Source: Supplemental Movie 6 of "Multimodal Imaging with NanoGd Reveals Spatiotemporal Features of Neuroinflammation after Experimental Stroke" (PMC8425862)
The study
The authors test NanoGd, a fluorophore-grafted gadolinium nanoparticle designed for uptake by phagocytic cells, as an imaging probe in mice with permanent middle cerebral artery occlusion. Two-photon microscopy in the living brain is paired with MRI to learn what the probe's signal reflects.

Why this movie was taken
It is one of two movies of the border zone, the cortex around the ischemic core, in an anaesthetised CX3CR1-GFP/+ mouse imaged through a thinned-skull window. Green is GFP in CX3CR1-expressing cells (microglia and monocyte-derived macrophages); red is NanoGd, injected intravenously one day after occlusion. Yellow is overlap. It is a single-panel 2D time-lapse, drift-corrected, from stacks taken every minute, typically for 10-15 min. Sessions were about 8 h or 28 h after injection; which one this is is not stated. The scale bar length is not given. Coloured arrows and arrowheads were added by the authors to mark examples of different categories of cell or signal.

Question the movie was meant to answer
What do CX3CR1-GFP cells look like in this region, how do they behave over minutes, and where is the NanoGd signal relative to them?

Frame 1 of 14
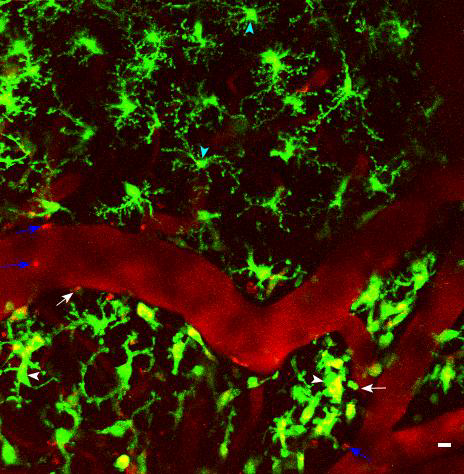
The cortex here lies at the edge of a permanent infarct, where resident microglia, recruited monocyte-derived macrophages and the vessels that deliver both cells and NanoGd meet. In healthy cortex, microglia tile the tissue, each sweeping its own territory with fine, motile processes. After stroke, danger signals such as ATP from dying cells make them retract and thicken those processes and become phagocytic, while monocytes enter from blood. CX3CR1-GFP marks both lineages, so shape and position only hint at origin. The time-lapse asks how these cells behave over minutes and which of them carry the probe.

Two states already coexist across one large surface vessel. On one side, microglia remain spaced and finely branched, almost without NanoGd. On the other, probably nearer the core, cells have swollen bodies and few, thick processes, or are compact and crowded along vessels, as expected of reactive microglia and macrophages. Many of these overlap with NanoGd, suggesting uptake, although overlap in a 2D view cannot prove it is internal. NanoGd also fills the vessel lumens, so probe remains in the blood, and GFP-negative puncta lie in or along vessels and in tissue: perhaps aggregates, or probe held by CX3CR1-negative phagocytes or endothelium.

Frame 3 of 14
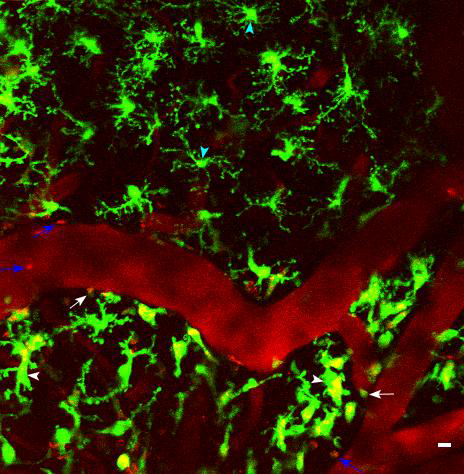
Two kinds of motility now separate. Microglia on the less-affected side keep their somata in place, within about 1 µm if the bar is 10 µm, while their fine processes turn over quickly, consistent with surveillance. Along the vessels, small cells travel: two compact CX3CR1-GFP cells with some NanoGd overlap creep along vessel margins, one on the large vessel and one on its side branch. A third CX3CR1-GFP cell appears just inside the large vessel's lower wall, first as a thin strand and then as a compact body, probably adhering or crawling there. Three GFP-negative NanoGd puncta also shift, two of them in opposite directions along the large vessel. Free particles in flowing blood would vanish between minute-spaced stacks, and drag would push them one way, so these are probably probe-loaded leukocytes crawling on the endothelium or in the perivascular space, perhaps neutrophils or CX3CR1-low monocytes. That makes my earlier idea of probe fixed in endothelium unlikely for these puncta.

Reactive cells on the other side change shape more: a NanoGd-overlapping cell beside the large vessel goes from rounded to angular, extending a protrusion along the wall, probably through actin remodelling. A branched cell's club-like end comes to overlap a NanoGd body that had lain beside its process, through contact or mere overlap in depth. No cell visibly crosses a vessel wall.

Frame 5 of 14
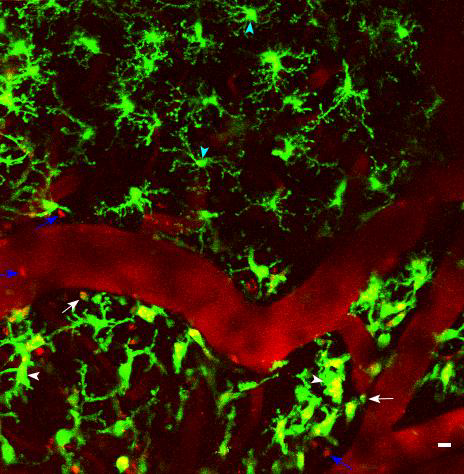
A CX3CR1-GFP cell may be starting to leave the large vessel: the newcomer inside the lower wall brightens, stretches to roughly 16 µm if the bar is 10 µm, and pushes its front end just past the lumen outline. A leukocyte entering the wall would do this, but so would one moving over the vessel's surface.

NanoGd-carrying, GFP-negative cells are probably moving through perivascular space and tissue as well as along vessel walls. One, lying flattened against the outer edge of the large vessel, rounds up and shifts about 6-7 µm toward a microglial process. It was already outside the lumen, so this is not an observed wall crossing. Another, by the side branch, drifts away from it, while the one overlying the large vessel elongates and creeps on, as a crawling leukocyte would. A further NanoGd body appears beside a swollen reactive cell and persists; it may have come from another depth, and nothing shows engulfment.

The small double-positive cell below the vessel nears a reactive cell's process tips, then backs off along the wall; the other continues slowly down its branch. That reactive cell's club-like end reshapes into separate bulbs, and the NanoGd it had overlapped is no longer there, so contact did not lead to visible capture. Across the vessel, microglial somata stay put while their processes sample.

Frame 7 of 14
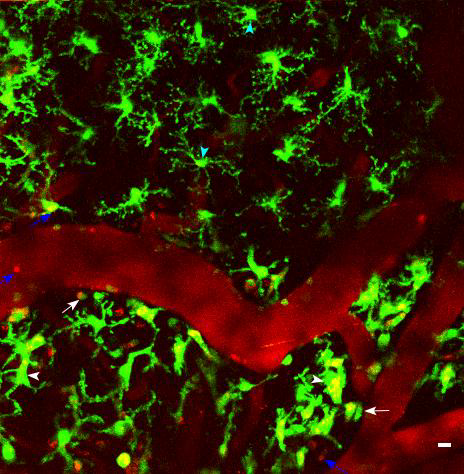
A CX3CR1-GFP cell now appears to pass out of the large vessel. The cell that had reached across the lower wall advances at roughly 6 µm/min if the bar is 10 µm, sends protrusions outward, then rounds up mostly outside the lumen outline with a narrow end still at the wall. That sequence fits diapedesis, although a cell sliding over the vessel's surface in the perivascular space could look the same in 2D.

NanoGd-loaded bodies keep roaming among reactive cells without clear capture, which favours migrating leukocytes over debris awaiting engulfment. The one beside the swollen cell stretches and moves away at roughly 5-6 µm/min. The one outside the large vessel has reached a microglial soma, where the signals now overlap; this could be early uptake or passage at another depth. Another stays at a branched reactive cell's arm.

The double-positive cell descending the side branch presses against a reactive cell. A neighbour's arm and the perivascular NanoGd-positive cell become bridged by a thin process, suggesting contact. A brief streak in the lumen suggests a fast-flowing probe-bearing object, so blood probably still moves here. Small bodies also appear along vessel margins while surrounding microglia stay equally sharp, so brief arrivals are likelier than a focus shift. Branched microglia still only sample.

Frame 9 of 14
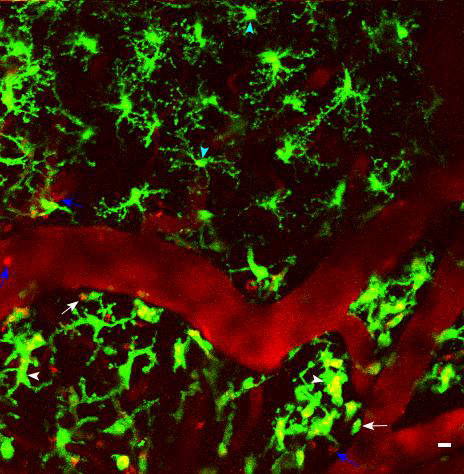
The CX3CR1-GFP cell outside the large vessel completes what looks like a wall crossing: it first trails a thin tail back to the lumen edge, as a transmigrating leukocyte does, then draws it in and flattens along the outer wall.

Contact with resident cells holds some leukocyte-like bodies but not others. The double-positive cell on the side branch presses against its neighbour, then emerges separate and elongated further down, at roughly 6 µm/min if the bar is 10 µm. The NanoGd body that left the swollen cell travels at about 7 µm/min; its signal meets a fine process tip and separates again, while a thin process follows its path. After photothrombotic stroke, microglia extend processes toward passing neutrophils (PMC5854356), so this may be similar. Another body enters the fork between a reactive cell's arms, while one at a neighbour's arm still stays there.

The NanoGd-positive body overlapping the microglial soma now lies at its far side, which favours passage over uptake. The one near the lower side branch doubles back toward it, and the one overlying the large vessel creeps on. Several small bodies along the vessel margins fade, consistent with brief transit. Branched microglia hold their territories, while reactive cells remodel thick processes around their retained NanoGd.

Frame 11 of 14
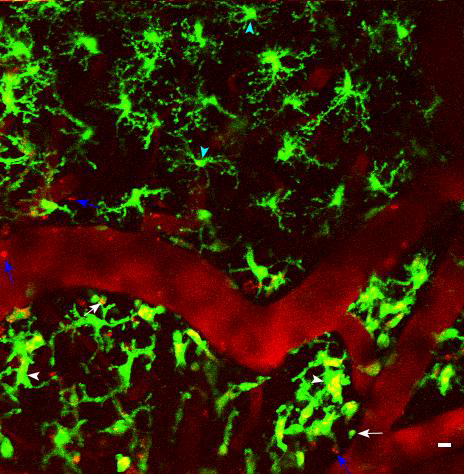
Motile leukocyte-like cells are threading between the arms of reactive cells, and some slip past while others stay. The double-positive cell below the large vessel first swings a few micrometres inward from the wall, then curves past a rounded CX3CR1-GFP body to a reactive cell's upright process, at roughly 7-10 µm/min if the bar is 10 µm. The rounded body is joined by a thin stalk to that cell's processes at first, so it may be a bulb-tipped process or a small cell in contact. A NanoGd-only body now lies near the spot the double-positive cell left, perhaps a follower, a shed fragment or an arrival from another depth.

Another NanoGd body passes from one side of that reactive cell's arm to the other and moves on below it. A swollen cell's process tip briefly overlaps NanoGd, then the signals separate, which suggests probing rather than engulfment. In contrast, the NanoGd at a neighbouring cell's arm stays and overlaps GFP, so it may be held or partly internalised. The NanoGd body that had overlapped the microglial soma elongates and continues beyond it, again favouring passage.

The side-branch cell advances, then pauses as a small round body, through loosened adhesion or partial exit from the imaged depth. Branched microglia keep their territories.

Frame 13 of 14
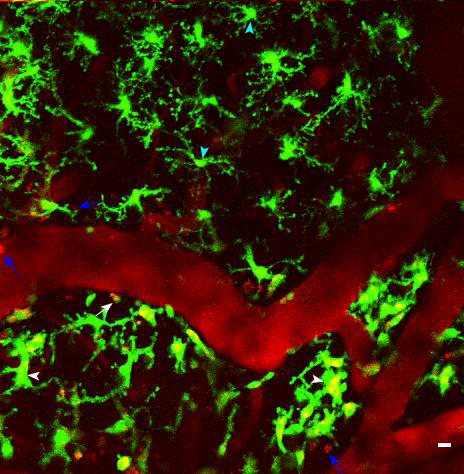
Leukocyte-like cells keep using the perivascular strip as a two-way route, moving between vessel wall and reactive cells. The double-positive cell below the large vessel leaves the upright process it had reached and returns to the wall, at roughly 5-7 µm/min if the bar is 10 µm. The rounded CX3CR1-GFP body it passed elongates but stays in place. The reactive cell beneath does not hold the traveller and shortens some of its upright processes. The same cell may be retaining another body, however: the NanoGd that had crossed its arm slows and now overlaps its lower process.

The side-branch cell fades and disappears, favouring my earlier suggestion of exit from the imaged depth over a simple pause. The NanoGd body beyond the microglial soma also dims and is lost from view. Deeper in the tissue, a NanoGd body moves off one reactive cell's process tip, stretches, and reaches a neighbour's arm, where it now overlaps GFP; this is a candidate for uptake, but similar contacts ended in separation. Another brief streak in the large vessel, now bright in both channels, supports continuing flow and may be a circulating double-positive cell. Branched microglial somata still hold their territories.

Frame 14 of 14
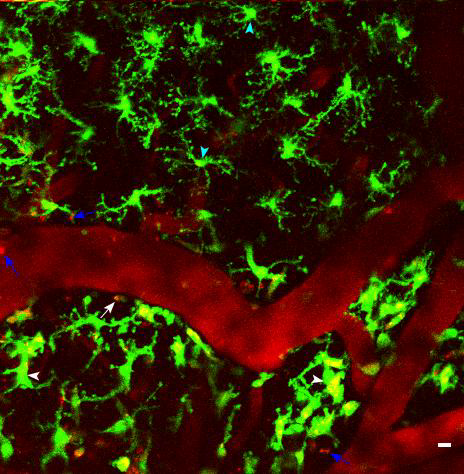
Reactive cells are reshaping thick processes at the vessel edge. The rounded CX3CR1-GFP body near the wall now sits on a thin stalk joined to the reactive cell below, so it is probably a bulb-tipped process, or possibly a separate cell it has contacted. That cell also withdraws its tall upright process. Nearby, the swollen NanoGd-overlapping cell becomes linked to a small body on the wall by a thick arch, through extension or contact.

The NanoGd overlapping that reactive cell's lower process stays there, which leaves it a candidate for capture. The deeper candidate now lies mostly outside the neighbour's curling arm, which argues against engulfment. Beyond the large vessel, a NanoGd body is seen again, now at a process tip of the microglia whose soma it had passed; if it is the same body, it has turned back toward the vessel.

The double-positive cell shifts only about 2 µm along the wall, if the bar is 10 µm, and the CX3CR1-GFP cell that seemed to leave the lumen is reduced to a thin, faint strip there, flattened or partly out of the imaged depth. Another NanoGd body stretches beside the side branch, as a migrating cell would. Branched microglia stay in place, so nearly all travel in this movie belongs to the small leukocyte-like cells.

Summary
At the infarct edge, resident microglia, reactive phagocytes and blood-borne cells share one perivascular neighbourhood. Times assume one frame per minute-spaced stack, about 13 min in all; distances assume a 10 µm bar. From 0 min, evenly spaced, branched microglia on one side of a large vessel keep their somata fixed to within about 1 µm (median) while their fine processes turn over, as in surveillance. Across it, swollen or crowded CX3CR1-GFP cells, many overlapping NanoGd, stay anchored while extending and withdrawing thick processes.

Small cells do nearly all the travelling. By 2 min, two double-positive cells creep along vessel margins. One, with faint NanoGd, goes down a side branch, advances fastest around 4-8 min, and is gone from the imaged plane by 12 min. The other detours to a reactive cell by 10 min and returns to the wall by 12 min. A further CX3CR1-GFP cell appears inside the large vessel's outline at 1 min, straddles its edge at 4 min, lies mostly outside by 6 min, and flattens on the outer wall by 8 min: a candidate wall crossing. GFP-negative NanoGd bodies also wander, probably as probe-loaded leukocytes; one apparently travels about 40 µm between reactive cells from 3 to 13 min. Many contacts with resident cells end in separation, but some last. NanoGd remains in vessel lumens throughout.

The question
The movie answers partly. Form and behaviour are clear: branched, stationary microglia almost without NanoGd (all frames); stationary reactive cells with thick, changing processes and frequent NanoGd overlap (frames 1, 5, 14); and small, mobile CX3CR1-GFP cells near vessels, some double-positive (frames 3-13). By one intensity threshold across the movie, clear NanoGd covers at most 3% of bright GFP area on the branched side and 12-24% in the reactive groups. NanoGd also lies in vessel lumens and in mobile GFP-negative bodies (frames 1-14), so its signal does not report CX3CR1-positive cells alone. Less clear is whether overlap means internalised probe, because this is a 2D view. Uptake is not proven: candidates in frames 7 and 13 separated by frames 9 and 14, while another, overlapping a reactive cell's lower process in frames 12-14, is unresolved. GFP cannot separate microglia from macrophages, and the session time is unknown.

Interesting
1. Two microglial states meet at one large vessel. The vessel may mark a perfusion or danger-signal boundary, or merely coincide with one. The contrast is clear, its cause uncertain. Blood-flow mapping and ATP-sensor imaging across several such vessels would test this.

2. A CX3CR1-GFP cell seems to leave the large vessel (frames 2-9), with a leading protrusion and a trailing tail, as in diapedesis. The shape sequence is clear, but movement over the vessel's surface is not excluded. Other cells near this vessel move in opposite directions (frames 1-4), and one outside it leaves and may later turn back (frames 5-14), suggesting active migration rather than drift in flow. A vessel-wall label, full 3D stacks, Ly6G and CCR2 reporters and integrin blockade would help.

3. Reactive cells touch many mobile NanoGd bodies and keep few. Most slip past, yet one stays at a cell's arm throughout (frames 1-14) and another slows at a lower process (frames 12-14). After photothrombotic stroke, microglia make contacts lasting minutes with neutrophils and sometimes internalise them (PMC5854356). Reactive cells here may be inspecting live leukocytes and keeping only some. Confidence is low, since apparent contacts may lie at different depths. Faster 3D imaging with a phosphatidylserine label and a pH-sensitive probe would distinguish these.

